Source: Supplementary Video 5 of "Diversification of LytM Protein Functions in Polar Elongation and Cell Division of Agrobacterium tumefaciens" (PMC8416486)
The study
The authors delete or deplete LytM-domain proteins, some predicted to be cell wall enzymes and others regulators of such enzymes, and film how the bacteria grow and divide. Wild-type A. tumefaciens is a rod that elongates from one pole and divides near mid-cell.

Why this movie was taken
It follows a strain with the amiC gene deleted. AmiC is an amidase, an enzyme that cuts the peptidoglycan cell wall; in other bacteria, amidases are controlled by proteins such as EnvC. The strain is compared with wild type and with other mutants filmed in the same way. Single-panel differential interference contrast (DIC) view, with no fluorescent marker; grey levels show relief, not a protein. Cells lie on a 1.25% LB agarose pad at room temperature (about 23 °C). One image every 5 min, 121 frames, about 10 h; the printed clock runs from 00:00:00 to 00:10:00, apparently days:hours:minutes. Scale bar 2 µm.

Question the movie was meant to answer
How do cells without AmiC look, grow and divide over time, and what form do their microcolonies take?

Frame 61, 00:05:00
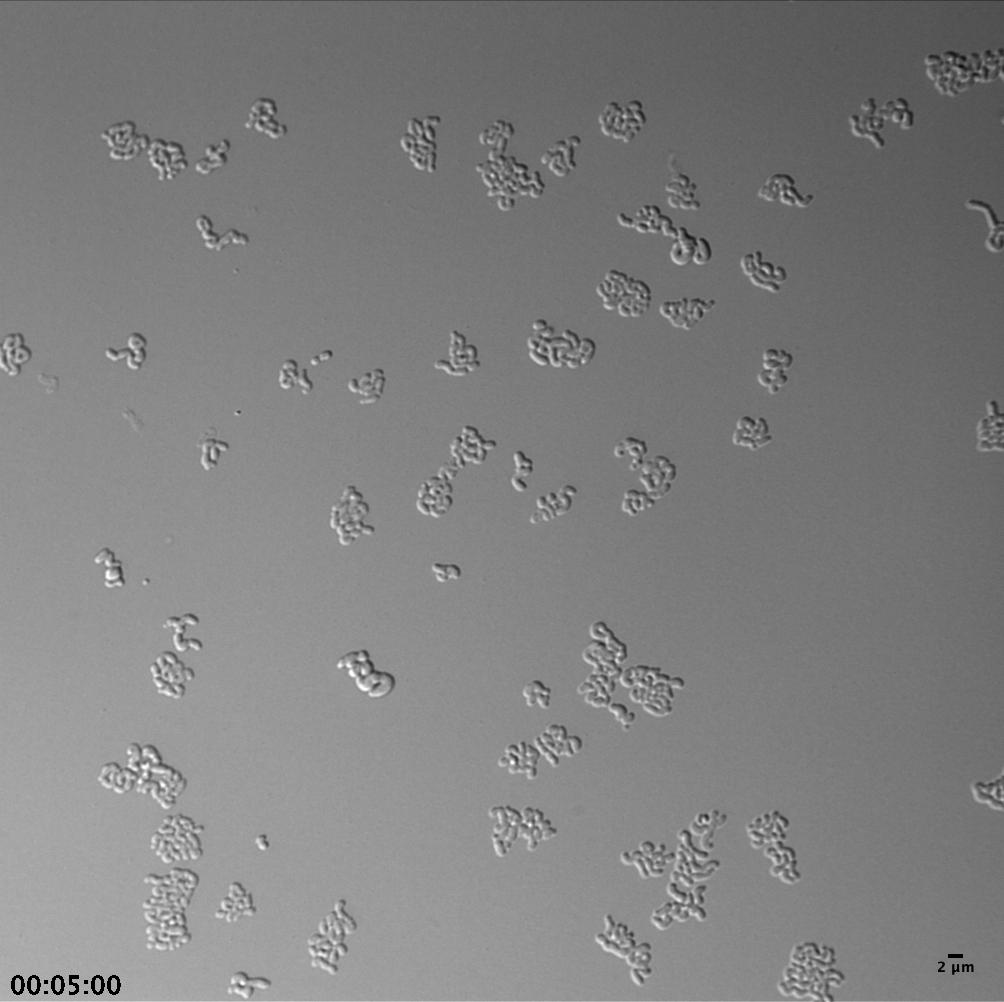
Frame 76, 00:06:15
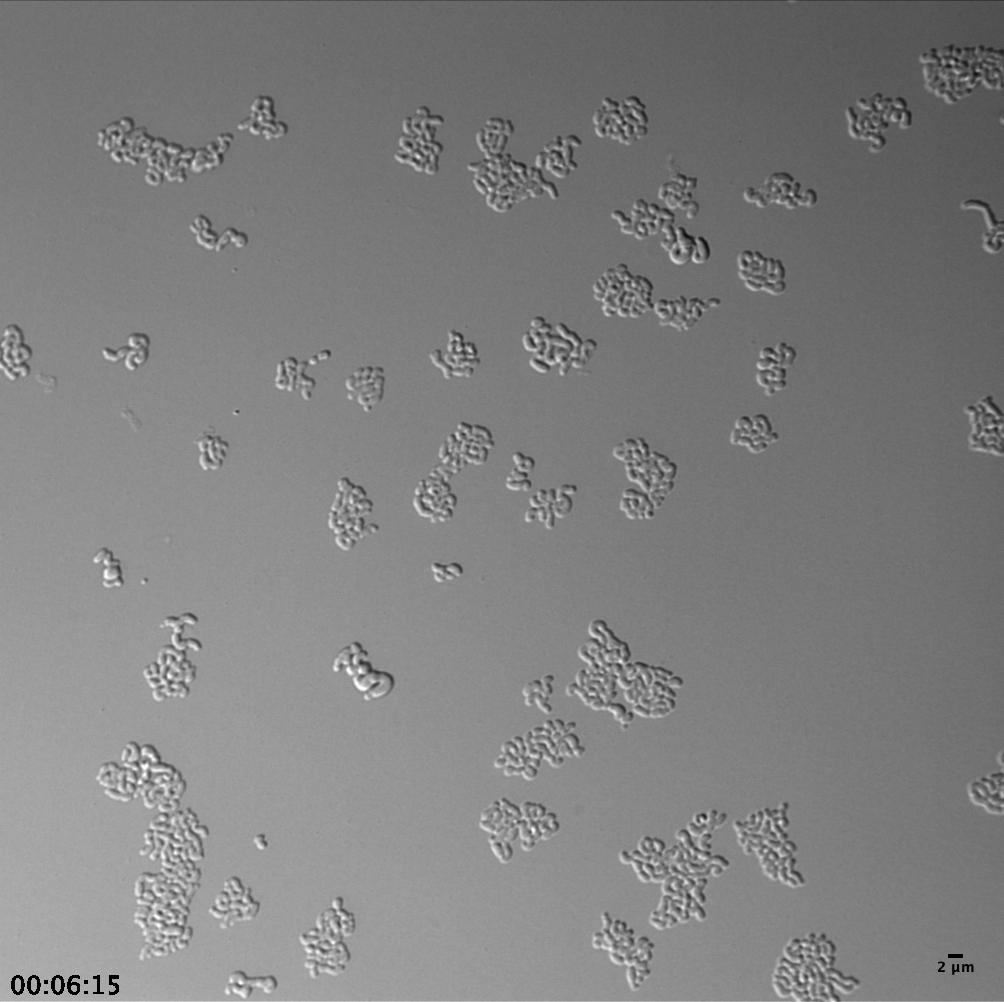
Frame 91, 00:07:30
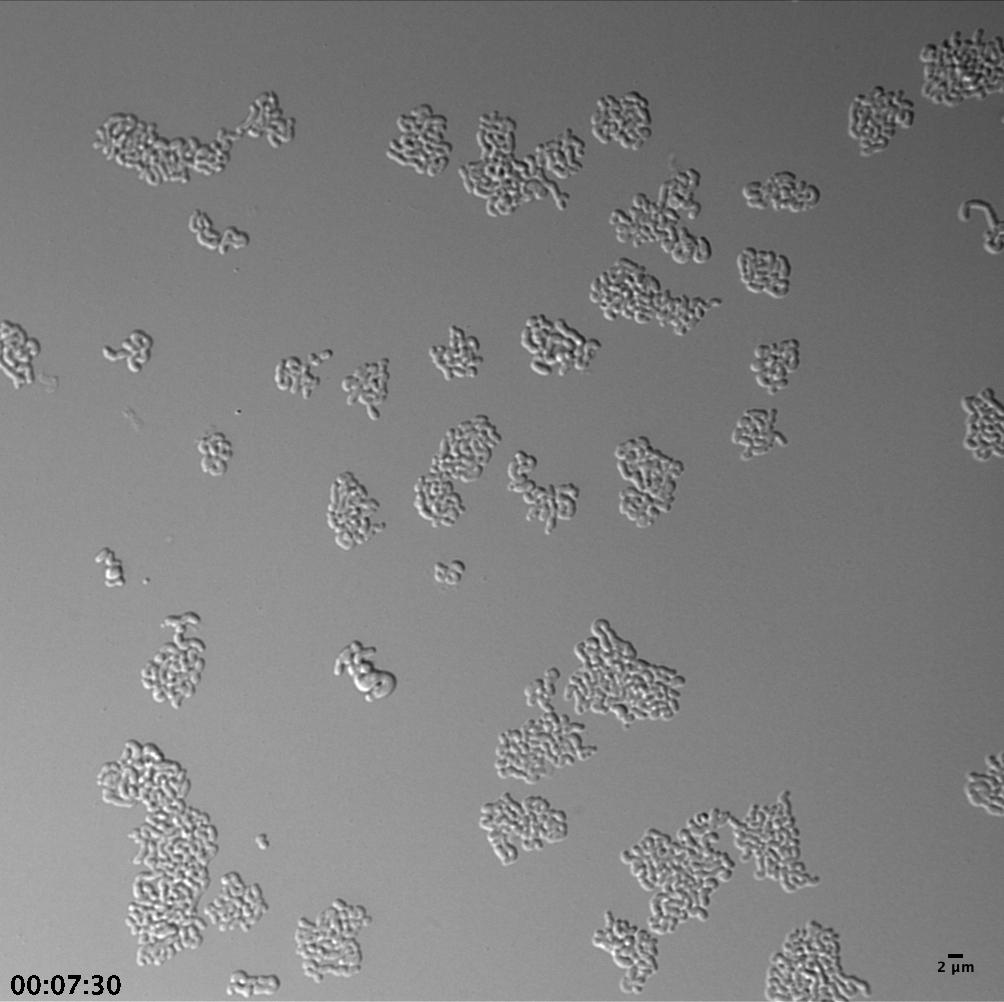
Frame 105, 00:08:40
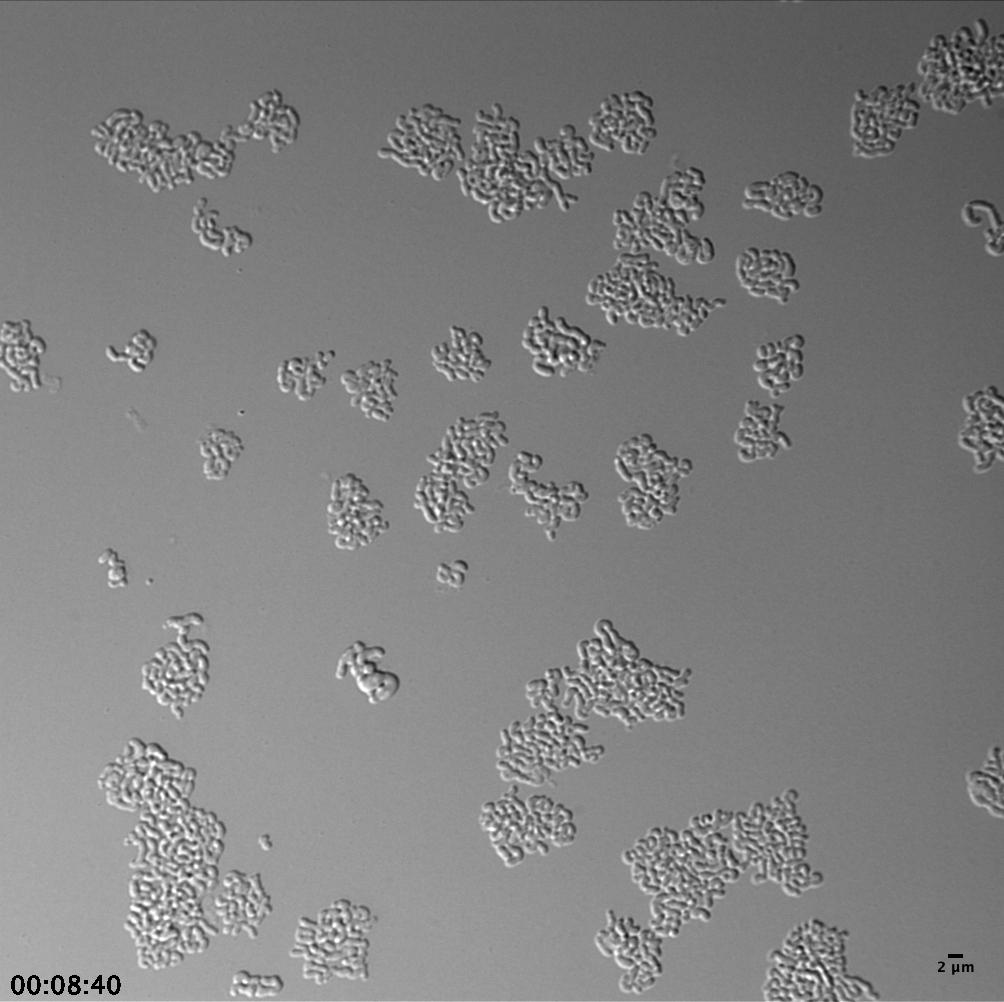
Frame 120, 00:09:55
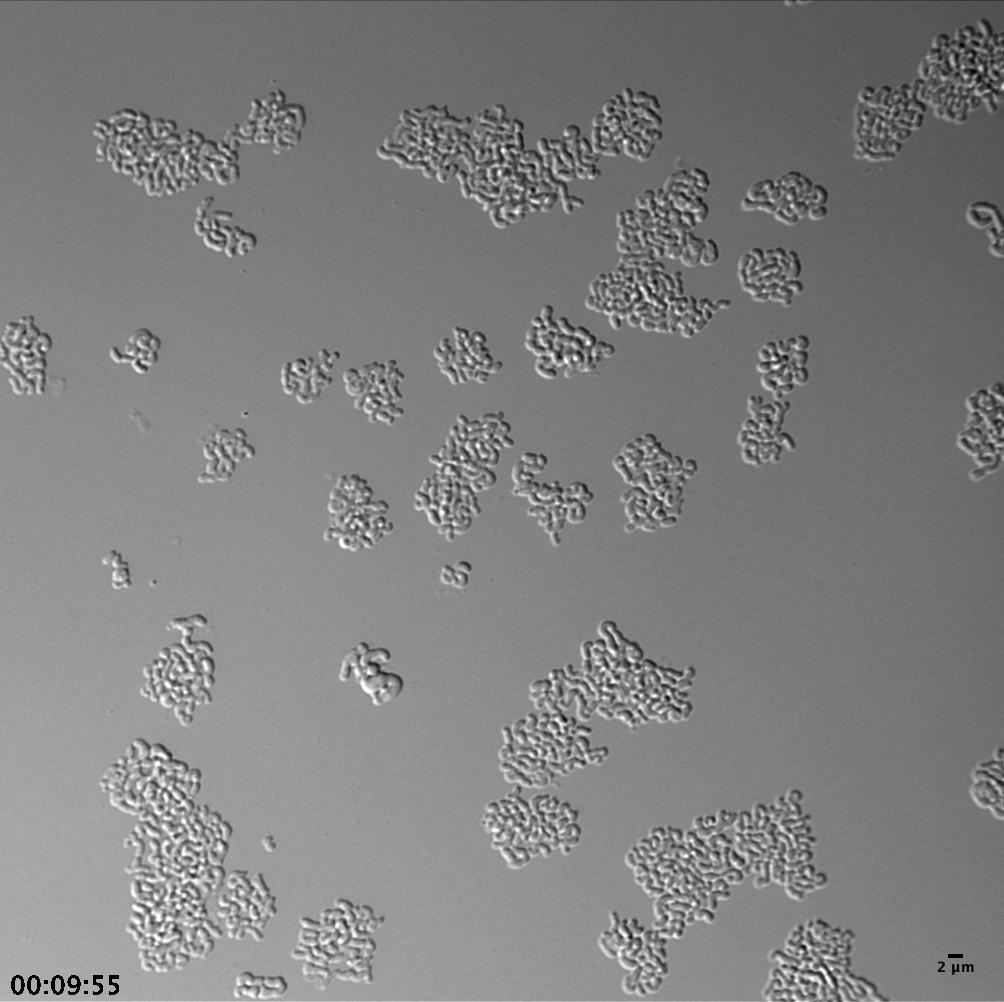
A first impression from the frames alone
Single lobes of a branched group empty while touching lobes survive and keep growing. Seen: one arm loses relief at 03:50-03:55, one daughter of the tracked rod at 04:20-04:25, and one end lobe at 05:20-05:25. Each takes about one frame interval, adjoining lobes stay sharp, and the groups later add lobes. In the tracked rod, an end lobe and a small junction lobe vanish together, as if they were the two ends of one bent daughter. Known: rupture of a shared cytoplasm should empty all of it. Inference: membranes are already sealed between many attached-looking lobes, so cytokinesis finishes without AmiC and any remaining defect lies in splitting the wall or in cell shape. The lysis works as an accidental test of compartment continuity in an unlabelled movie.

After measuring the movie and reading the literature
Single cells burst; touching neighbours survive
In a movie of bacteria lacking a wall-cutting enzyme, five cells or cell groups suddenly emptied, and in four cases touching neighbours survived; two normal cells did the same in the control movie, so this looks like ordinary death of single cells and not an effect of the missing enzyme.

What this movie cannot test comes first: it has no membrane, cytoplasm or wall label, so neither a sealed septum nor an unsplit wall is ever seen.

When a bacterium bursts it loses its refractive contents and its DIC relief collapses to a ghost. The first reader saw this in three lobes; all three are real, and an automatic search adds two, giving five losses in ten hours. In four of five a touching neighbour survives. Relief falls from 28.6 to 6.2 in the outer arm (frames 47-48), from 31.2 to 6.6 and 18.8 to 5.8 in two lobes of the tracked rod's daughter (53-54), and only from 17.2 to 9.8 in the central group (65-66). Debris is unchanged. Three events have clear lasting ghosts; the two in crowded colonies are weaker.

Some measurements go against the reading. In two of five events several lobes empty together: the tracked daughter, and an isolated S-shaped body at frames 37-38. Lobes are therefore not automatically compartments. The neighbour of the outer arm holds its relief at the loss but declines later as the group rearranges.

I traced one of five lineages. The rod constricts over frames 18-23, snaps into a bend at 24, its halves shift, and one daughter bursts at 54, about 2.5 hours later. The survivor was most simply a separate sister.

Wild type is the key control: two of two rod losses leave touching neighbours intact, though one has only three later frames. Similar losses occur in the envC and double mutants. Crude rates show no excess in the amiC deletion relative to wild type; the double mutant is highest, but counts are too small to rank. In Video 7, one branched body empties whole, as a shared cytoplasm should, while another loses one lobe only.

So the best reading is ordinary death of single, mostly already divided cells. A membrane barrier is a fair inference. A remaining wall-splitting defect is not shown, and the cause of lysis is untested.

The source paper already concludes that A. tumefaciens divides without an amidase and that AmiC is not needed for cell separation; its electron microscopy is of the envC mutant, and Figure 4D shows amiC microcolonies. S. meliloti amiC mutants likewise do not chain, unlike mycobacteria and Caulobacter. What is left as new is a count of five losses, with no effect tied to AmiC.

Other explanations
1. Focus loss or display change: against, debris, neighbours and ghosts; under 3% for the three clear events. 2. Displacement rather than lysis: it does fool the detector (2 wild-type hits at frames 14 and 16); ghosts exclude it for events 1, 2, 4, but it stays possible for event 5. 3. Sealed membranes with unsplit wall (chained cells): about 10%; cannot be excluded for any single touching pair, but the one traced pair snapped and moved apart, wild type looks alike, and the paper reports no chaining. 4. Lysis promoted by loss of AmiC: untested. Crude rates per cell area and time: wild type 2/0.30, amiC deletion 5/1.51, envC about 4-5/2.11, double mutant 5/0.41 Mpx·h, that is about 6.7, 3.3, 2 and 12. The amiC deletion shows no excess, but the double mutant is highest; single movies, tiny counts, different intervals and focus, so no ranking is justified. 5. Every lobe is a compartment: against, 2 of 5 events emptied several lobes together.

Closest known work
Nearest: PMC8416486 (source, opened): same strain and movie, same conclusion that division completes without AmiC. PMC7822825 (opened, passages): S. meliloti amiC mutants are curved with 'no cell chaining phenotype'; AmiC not strictly required for division. What is left as new: only that 5 sudden losses can be counted in this movie, and 4 leave touching neighbours alive; wild type shows it too. Contrasts: PMC5430687 (opened, passages), mycobacterial ami1 mutant with real chains, septa and branches; PMC10336132 (opened, passages), Caulobacter depleted of AmiC shows only chaining. PMC6638016 (Xanthomonas amiC) seen as abstract opening only. E. coli envC nlpD chains of sealed compartments are known to me here through the source's introduction (Uehara 2009, not opened).

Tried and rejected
First crops used wrong coordinates, redone in checks. Focus and display drift rejected by debris and neighbour traces. False detector hits removed by eye: moving or rearranging cells, scale bar, clock. Claim of excess lysis without AmiC dropped. Only 1 of 5 lineages was traced back to its division; the rest were not. Six searches found no paper using spontaneous lysis of a lobe as a compartment test; titles and abstracts only.

